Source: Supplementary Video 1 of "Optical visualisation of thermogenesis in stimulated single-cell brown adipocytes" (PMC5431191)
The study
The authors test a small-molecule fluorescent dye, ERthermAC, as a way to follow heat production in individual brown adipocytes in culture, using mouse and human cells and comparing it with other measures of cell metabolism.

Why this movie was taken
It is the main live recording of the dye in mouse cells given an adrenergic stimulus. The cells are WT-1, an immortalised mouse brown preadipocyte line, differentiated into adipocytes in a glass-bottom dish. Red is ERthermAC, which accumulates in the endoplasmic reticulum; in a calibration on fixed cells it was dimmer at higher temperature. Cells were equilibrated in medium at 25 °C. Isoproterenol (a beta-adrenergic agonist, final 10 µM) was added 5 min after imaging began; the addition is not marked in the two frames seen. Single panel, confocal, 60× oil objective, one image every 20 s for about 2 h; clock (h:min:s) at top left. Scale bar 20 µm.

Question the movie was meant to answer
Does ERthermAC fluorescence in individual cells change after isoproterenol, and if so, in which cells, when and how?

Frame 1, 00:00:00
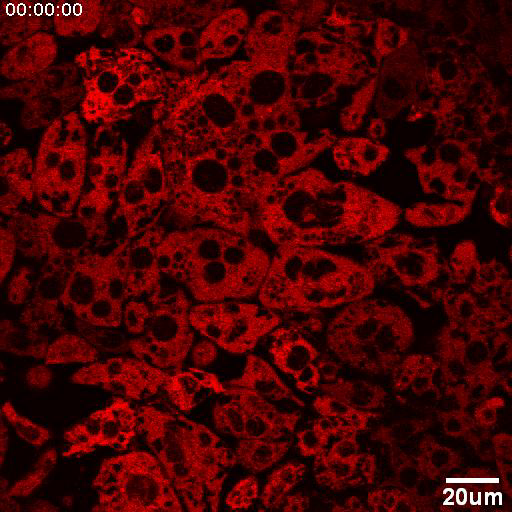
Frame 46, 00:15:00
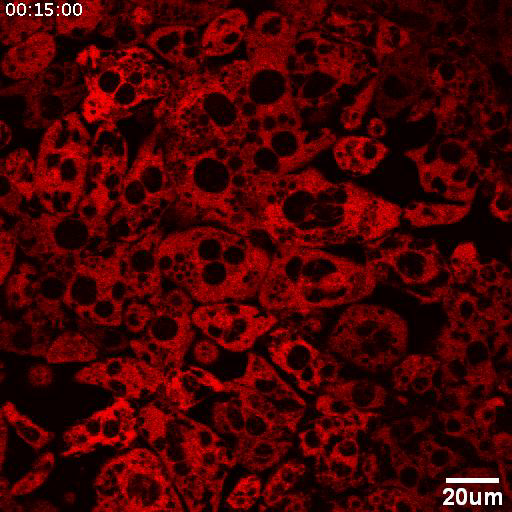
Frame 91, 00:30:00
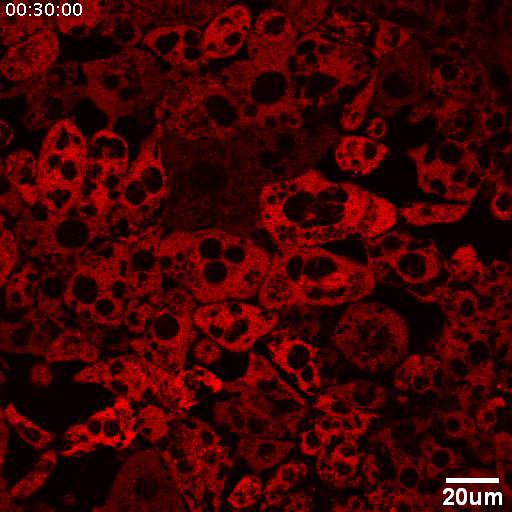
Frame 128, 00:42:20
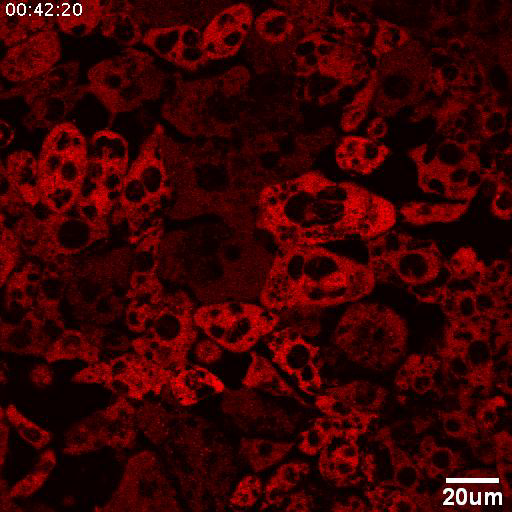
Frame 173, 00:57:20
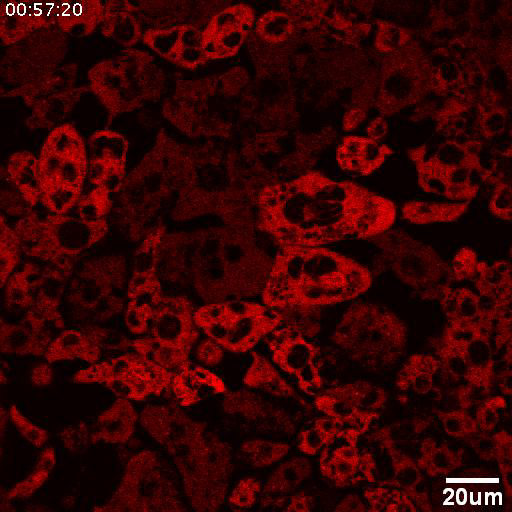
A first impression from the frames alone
Faded cells seem to converge on a similar absolute brightness despite very different starting levels. The ragged cell began far brighter than the broad cell, yet after switching both sit in a narrow faint range, as do the later responders. The notes put residual signal anywhere between a sixth and two-fifths of baseline, which is what a common absolute floor would give. A purely thermal response should multiply each cell's signal by a factor set by its warming, so starting differences should persist unless brighter cells happened to warm more. A common floor instead suggests that retained dye is lost or equilibrates to a residual pool, with autofluorescence or dye in another compartment setting the floor. This is an inference from brightness by eye.

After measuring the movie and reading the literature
Faded fat cells do not share one floor
In one movie, 22 brown fat cells that lost their heat-dye signal ended at brightness levels only weakly related to where they began, but most dipped lower and then partly recovered, so a fixed common floor is not supported and the cause of the weak relation is untested.

Brown adipocytes given isoproterenol lose most of their ERthermAC signal abruptly, each at its own time. The first reader proposed that they all settle at one absolute brightness, set by residual dye or autofluorescence, which a purely thermal signal should not do.

The decisive tests of cause (unstained cells, dye in the medium, dye lifetime) cannot be run on this movie. What can be tested is the proposed regression. In 22 switched cells, 20 end below half their initial level. Final brightness depends weakly on initial brightness: p80 log-log slope 0.48 [0.18,0.83], intercept 28 [10,43], and 0.52 [0.24,0.79] after adjusting for switching time. Strict proportionality fits poorly, but so does a zero-slope floor. The observation is half right: sublinear on the full set, without a common level. Relative spread is the same at start and end, so much of the visible convergence is general shrinkage.

Several measurements limit even this. Removing three bright ragged cells makes proportionality admissible again. Non-responders are sublinear by one of two measures. I first thought that cells converge slowly after the drop; with the shared term removed this weakens to rho -0.50 (P=0.02, n=20), is not significant without the ragged cells, and appears in non-responders too. I therefore do not claim it.

A hard floor is contradicted by the dip: 19 of 22 cells by p80, 18 by mean, rebound at least 10% after their minimum, although only 14 and 11 end that far above it. In the one independent movie, ten human regions end between 23 and 94, a weak test with no common level.

Whether something other than heat contributes remains open. Fixed cells at 43 °C retain about 0.5-0.6, more than most switched cells here, but without background subtraction only 13 of 22 fall below 0.5 by mean. ER-Tracker Green is stable on average, and the parent dye's thiol-reactive group is lost with the alpha-chlorine, so looser anchoring is plausible but inferred. Dark spaces brighten more in non-responders than in switched cells, so they give no evidence of redistribution. ER-pHluorin turns punctate at the switch in the published cell, making remodelling a serious rival.

The paper plots relative intensity and concedes unknown factors. The nearest paper opened, PMC9434161, already explains that intensity readouts depend on probe concentration and focus. What is new is one inconclusive regression.

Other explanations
1. Residual dye pool or slow dye re-equilibration (about 20%). For: sublinear slope on the full set, persisting after adjustment for switching time; ER-Tracker Green stable on average (Fig S14); parent dye had a thiol-reactive group and ERthermAC lacks the alpha-chlorine, so looser anchoring is plausible (inference). Against: rebound in 19 of 22; convergence not specific to switched cells; human levels 23-94. Dark spaces did brighten by the end in 17 of 19 switched cells, but also in 6 of 6 measurable non-responders and by more (median 14 to 52 against 12 to 22), so this is no evidence of dye redistribution.
2. Geometry and ER remodelling (about 20%; may add to the others): thinning, droplet packing, overlying cells. For: ragged cells drive the slope; DIC changes at the drop; ER-pHluorin turns from smooth to punctate at the switch in one cell (Fig S16C). Untested here: cell thickness.
3. ER pH transient. Fig S16B shows an abrupt rise, overshoot and settling, resembling the dip and rebound, but the dye changes only 8.5% over pH 7.0-8.1. Too small alone.
4. Fixed autofluorescence or offset floor (about 5%): background subtracted; minima below later levels.
5. Unresolved, including chance from n=22 (about 5%).
6. Bleaching: non-responders keep a median 0.96-1.00; Fig S4 shows about 2% loss under stronger light. Saturation: at most 1.2% of pixels in cells checked.

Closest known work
Nearest: PMC9434161 (Thermo Greens, opened by keyword). It calls ERthermAC qualitative and intensity-based and says lifetime, unlike intensity, is independent of probe concentration and focus drift; its ER dye's lifetime went only from 1.90 to 1.87 ns in brown adipocytes. Same general concern; no comparison of absolute initial and final brightness.
PMC5431191 (source, opened): same cells, relative drop only.
PMC5719795 (opened by keyword): two-dye ratio to cancel redistribution with membrane potential; mitochondria.
PMC9449420 (opened by keyword): unequal dye diffusion on depolarisation affects sensitivity; mitochondria.
PMC4204065 (opened by keyword): parent dye with thiol-reactive group.
Left as new: only the absolute final-versus-initial regression in 22 cells of one movie, with an inconclusive cause.

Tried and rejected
Slow convergence as a specific feature of switched cells: weakened when the shared term was removed, not significant without three ragged cells (n=17), and present in non-responders; withdrawn as a claim. Void filling as proof of dye redistribution: 17 of 19 switched but 6 of 6 non-responders, and larger there; droplet shrinkage or focus is the simpler reading (inference). Switching time as the explanation of sublinearity: not enough. Final level against position: weak (|rho| 0.24-0.34). Bleaching, saturation and duplicated frames (minimum frame difference 5.5) rejected. A hand-drawn Xdim cell (raw p80 58 to 85) and Rmid were left out of the 22 as not clean switchers. Per-cell "fixed" columns printed in a check have min and fin labels swapped; regressions use the correct columns.

